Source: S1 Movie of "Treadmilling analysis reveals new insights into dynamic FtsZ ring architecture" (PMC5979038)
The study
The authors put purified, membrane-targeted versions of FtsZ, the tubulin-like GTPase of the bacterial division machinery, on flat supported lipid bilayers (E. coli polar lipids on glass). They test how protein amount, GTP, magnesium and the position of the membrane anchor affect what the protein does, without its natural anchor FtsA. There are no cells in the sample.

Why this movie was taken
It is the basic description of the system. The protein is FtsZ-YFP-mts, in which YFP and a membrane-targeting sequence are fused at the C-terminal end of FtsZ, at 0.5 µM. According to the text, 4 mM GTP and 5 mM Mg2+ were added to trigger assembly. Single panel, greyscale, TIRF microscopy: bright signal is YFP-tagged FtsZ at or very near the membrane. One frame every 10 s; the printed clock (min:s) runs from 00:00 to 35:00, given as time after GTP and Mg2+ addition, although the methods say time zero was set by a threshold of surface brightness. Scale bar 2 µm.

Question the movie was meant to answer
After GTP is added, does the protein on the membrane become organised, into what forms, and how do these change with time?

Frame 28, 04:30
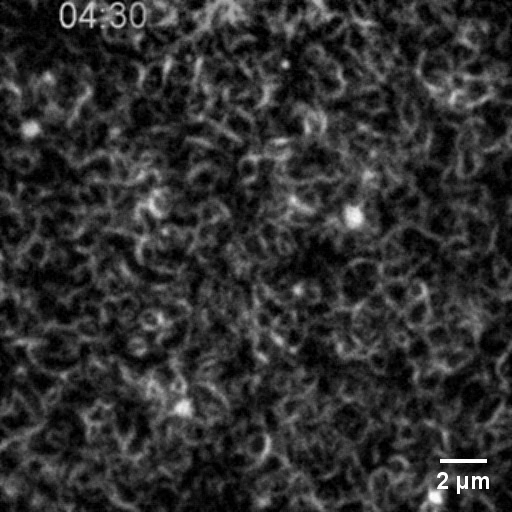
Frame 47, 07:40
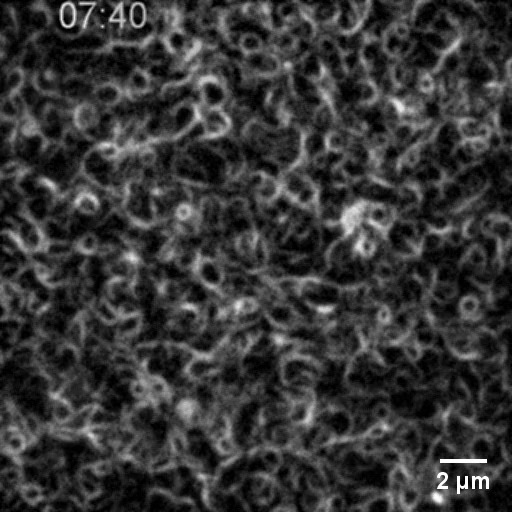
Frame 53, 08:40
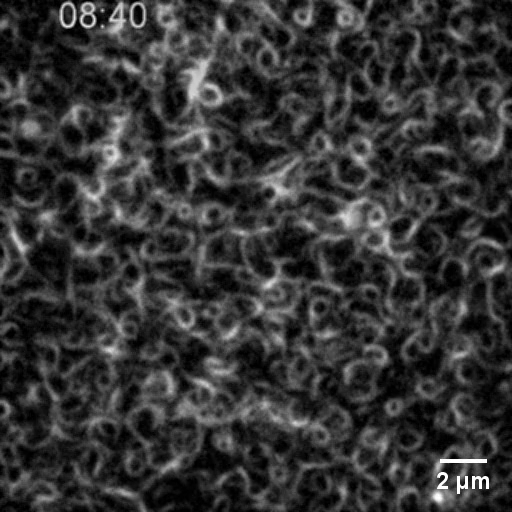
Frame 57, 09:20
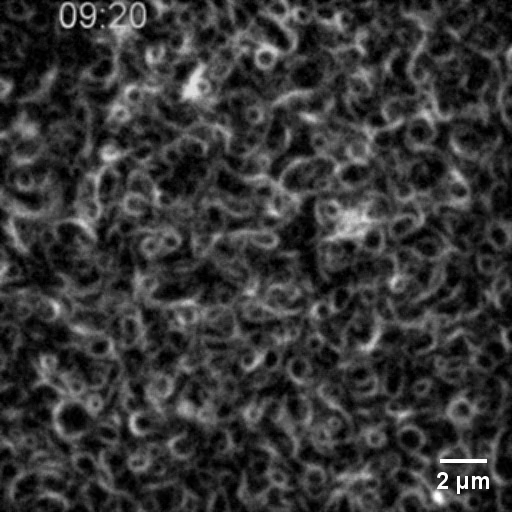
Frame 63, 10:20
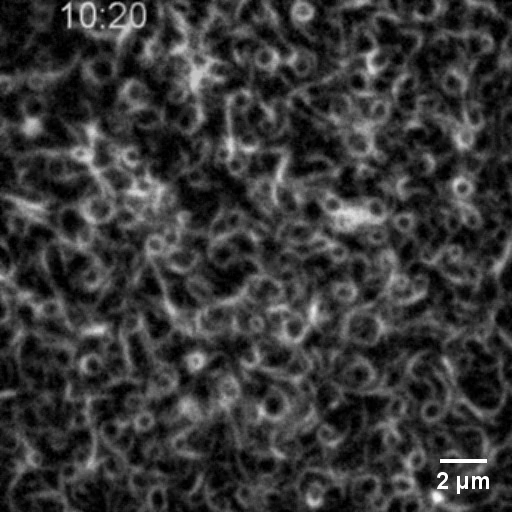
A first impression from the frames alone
A few membrane sites seem to keep a memory: dense FtsZ returns to the same places for up to about 30 min while its form changes completely. Frames show a hazy patch at the upper site at 02:00-03:00, a streak at 04:00, a dense wedge at 08:40-09:20, a branched node at 10:20-12:00, ring and junction forms at 13:00-20:00, a broad band at 22:00-23:00, and then one of the brightest thick rings from about 24:00 to 35:00. The left hub passes through cluster, wedge, comet-like node, curved bundle, small ring and node again. The notes describe these episodes one by one but do not treat the place itself as persistent. Since most filaments at 5-8 min last under 30 s, a site that outlives its structures needs an explanation. Inference: either dense FtsZ re-nucleates from its own local remnants (self-templating), or a fixed bilayer or glass feature, such as a lipid patch, adherent vesicle or pinning defect, recruits it.

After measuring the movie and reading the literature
FtsZ-rich spots persist minutes, rarely half an hour
On one artificial membrane, crowded spots of a bacterial division protein tended to stay crowded for about 8 minutes while the fine filament pattern changed, but memory over half an hour was not shown for spots in general, and the clearest example was mostly one ring that survived.

The tests that would settle the cause, a lipid dye in the same field and GTP wash-out with re-addition, cannot be run on these files, and only one movie (one field) is long enough. The test I could run on 30-min memory came out mostly against it. Of the 20 densest places in the first 4 min, only 3 were in the densest tenth at the end, where 2 are expected (p=0.28); starting from frames 13-45, 4 of 20 (p=0.16). The reader's long memory therefore does not hold for crowded places as a group.

A shorter memory does hold. Places chosen in frames 13-30 and tested about 8 min later gave 9 of 20 in the densest tenth, and frames 1-25 gave 10 of 20. Coarse density correlates at r=0.39 after 5 min and 0.23 after 10, with a null near zero. Meanwhile the fine pattern in the first 10 min drops to r=0.13 in one minute. Small movements also lower that number, so complete renewal is not proven. By eye, haze, streak, wedge and branched node follow one another near the upper site.

Of the three sites named, the upper one is exceptional over the whole movie (z=2.82; strictest null 99% 2.60), the left hub is weaker (2.50; above 95% only), and the ring pair is a single episode. Even at the upper site 'return' is the wrong word: the disk falls below the field mean in 3 of 211 frames, and the late thick ring traces back to about frame 79. That part is ring survival, which the paper already describes.

Cause is inferred. Persistent dark places, haze at time zero in Fig 1A and uneven no-GTP layers in Fig 5 suggest an uneven membrane. The lack of start-to-end prediction, and a partial-correlation test that vanishes without the top sites, favour simple carry-over of local protein. Fixed illumination and the visible bright specks do not explain it in general. In the other movies density stays put in 6 of 6 panels, but they are too short, and the GTPase-poor mutant shows the same gap between coarse and fine.

The nearest paper opened measured network autocorrelation in FtsZ/FtsA/ZapA (PMC6917738); another reports minutes-long rings and large density fluctuations (PMC10709145). What is left is a modest, several-minute density memory in one field.

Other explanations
1. Carry-over of local density alone, no fixed feature (about 33%). For: gradual loss with time and chance-level prediction from start to end; partial correlations mostly null without the top sites. Against: minutes 5-10 match minutes 30-35 as well as minutes 20-30 (0.22 vs 0.21, 0.19), and 7 of 20 places from frames 30-60 are dense at 181-211.
2. Static illumination or display pattern as main cause (about 7%). Against: site/field ratio changes, upper 1.39-2.55 in 150 s means with minimum 0.82; left hub minimum 0.81, up to 2.78; a fixed pattern should also predict start to end. It may add a little.
3. Bright puncta (vesicles or aggregates) as lasting recruiters (about 4%). Against: 13 positions average z=4.1 in minutes 0-5 but 0.17-0.43 after 15 min (null SE 0.28). For: (352,217) is a hub to about 12 min and several positions stay at z 1.4-2.4 late. Hidden defects are not excluded.
4. Chance plus picking the brightest places (about 1% for the early effect; likely enough for most apparent 30-min cases, and not excluded for the left hub at the strictest null).

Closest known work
Nearest opened: PMC6917738 (passages), FtsZ/FtsA with ZapA: temporal image autocorrelation of the network, fast loss without ZapA, slow with it. Same measurement; not split into place and fine pattern.
PMC5979038 (source, opened): same system; nucleation sites and stabilising rings.
PMC10709145 (passages): rings last about 5-6 min though monomers last about 7 s; activity gives large density fluctuations, a ready ordinary cause for slow density patches.
PMC11473364 (passages): ordering by local dissolution; nucleation at an imposed constant rate.
PMC7320174: searched for nucleation/persistence/defect words, no match.
PMC12324453, PMC6117030 (abstracts only): membrane composition or topography shapes other protein patterns.
Left as new: in one FtsZ-YFP-mts field without FtsA, micrometre-scale density outlasts the fine pattern by several minutes before rings settle.

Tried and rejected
Rejected: drift, repeats, saturation; static illumination as sole cause and bright puncta as lasting recruiters in general; the ring pair as a memory site; the late thick ring as a 'return'; general memory from start to end (3-4 of 20). The hidden-fixed-field test was positive only with top sites. T108A shows the same fine/coarse gap, so turnover is not isolated by it. A check failed on syntax and was rerun as a check. The (279,304) peak abuts a masked punctum and is not counted. Puncta were picked by eye. Tests that cannot be run here: lipid dye in the same field; GTP wash-out and re-addition; a second long movie.

